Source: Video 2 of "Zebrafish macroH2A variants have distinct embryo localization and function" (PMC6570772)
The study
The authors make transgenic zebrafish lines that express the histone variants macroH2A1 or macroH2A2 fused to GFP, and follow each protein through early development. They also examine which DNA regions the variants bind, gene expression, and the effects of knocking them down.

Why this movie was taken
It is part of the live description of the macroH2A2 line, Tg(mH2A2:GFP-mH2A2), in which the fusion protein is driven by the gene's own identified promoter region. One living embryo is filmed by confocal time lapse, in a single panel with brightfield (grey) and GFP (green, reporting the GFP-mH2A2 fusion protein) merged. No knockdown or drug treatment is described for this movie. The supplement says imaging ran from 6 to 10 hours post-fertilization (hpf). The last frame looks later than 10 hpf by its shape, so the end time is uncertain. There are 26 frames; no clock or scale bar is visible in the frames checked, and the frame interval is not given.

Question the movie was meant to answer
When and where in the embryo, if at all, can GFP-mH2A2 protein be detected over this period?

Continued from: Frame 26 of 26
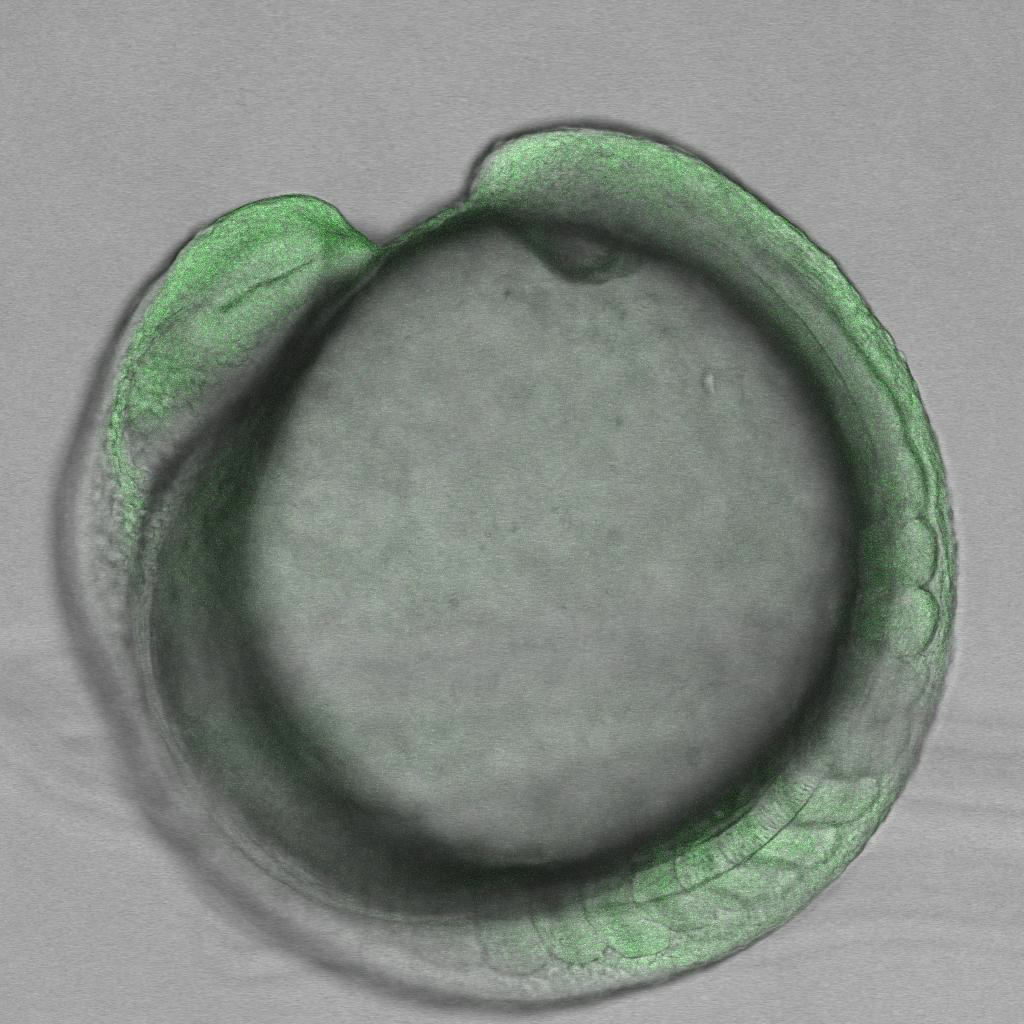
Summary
The embryo turns a cap of cells into a body axis, first by spreading, then by convergence and segmentation. At frame 1 (about 6 to 7 hpf) the blastoderm covers a little under 60% of the yolk. By frame 7 it surrounds the yolk in this plane, near the end of epiboly (about 10 hpf), probably drawn by radial intercalation and yolk syncytial layer contraction known from other work. Cells then probably converge dorsally: the first somite boundaries show by frame 13, and by frame 15 the head has thickened opposite a probable tail bud. By frame 19 there are seven or eight visible somites and a likely optic primordium (about 13 hpf). New blocks then appear at about one per frame. By frame 26 there are roughly fourteen visible somites, a raised tail bud, a notochord-like cross-striated strip and a probable Kupffer's vesicle, placing the embryo at about 16 hpf or later because anterior somites may be out of section. Epiboly and the somite rate both suggest roughly 30 minutes per frame. The stretch between frames 7 and 19 looks shorter, perhaps because early somites were hidden, so times are approximate. The movie clearly runs well past the stated 10 hpf.

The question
The movie answers this partly. Frames 1 to 11 show weak, grainy GFP following the tissue, briefly brighter in the closing margin, without any lasting rise; this does not separate fusion protein from autofluorescence. From frame 12 GFP climbs in the head, reaching more than three times its frame 11 level by frame 15 and nearly twice the trunk level, then nearly levels off. The climb starts as the head rolls into plane, so it does not date the onset. From frames 15 to 26 GFP rises to nearly twice its level in the tail bud and about doubles in the posterior somites while the head barely changes, so the protein is most likely widespread during segmentation. Dim stretches of trunk are probably out of section, so they do not show absence. Exact onset, cell types and nuclear location remain unresolved. No nuclei are distinct here, whereas the companion macroH2A1 movie shows about a hundred or more nuclei, and a later movie of this same line shows a few nucleus-sized bright spots near the eye. No non-transgenic sibling is shown.

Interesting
1. The head brightens before the tail bud and somites (frames 12 to 26). GFP-mH2A2 may accumulate earlier in anterior tissue, but the head signal rises just as the embryo rolls, which could mimic this. Low confidence. Full z-stacks normalized to a ubiquitous nuclear reporter, with non-transgenic siblings, would test it.

2. The tail bud, which in other work contains undifferentiated progenitors, becomes at least as bright as the formed somites by frame 26. If real, GFP-mH2A2 presence does not simply track differentiation; tissue thickness could contribute. Moderate to low confidence. Nuclear imaging with progenitor and muscle markers, plus chromatin fractionation to separate incorporated from free protein, would test it.

3. In frame 1 the grain concentrates along the outer blastoderm, where the enveloping layer lies. This early-differentiating epithelium might accumulate the fusion first, but surface autofluorescence or better light collection is at least as likely. Low confidence. High-resolution imaging with an enveloping-layer marker, in transgenic and non-transgenic siblings, would distinguish these.

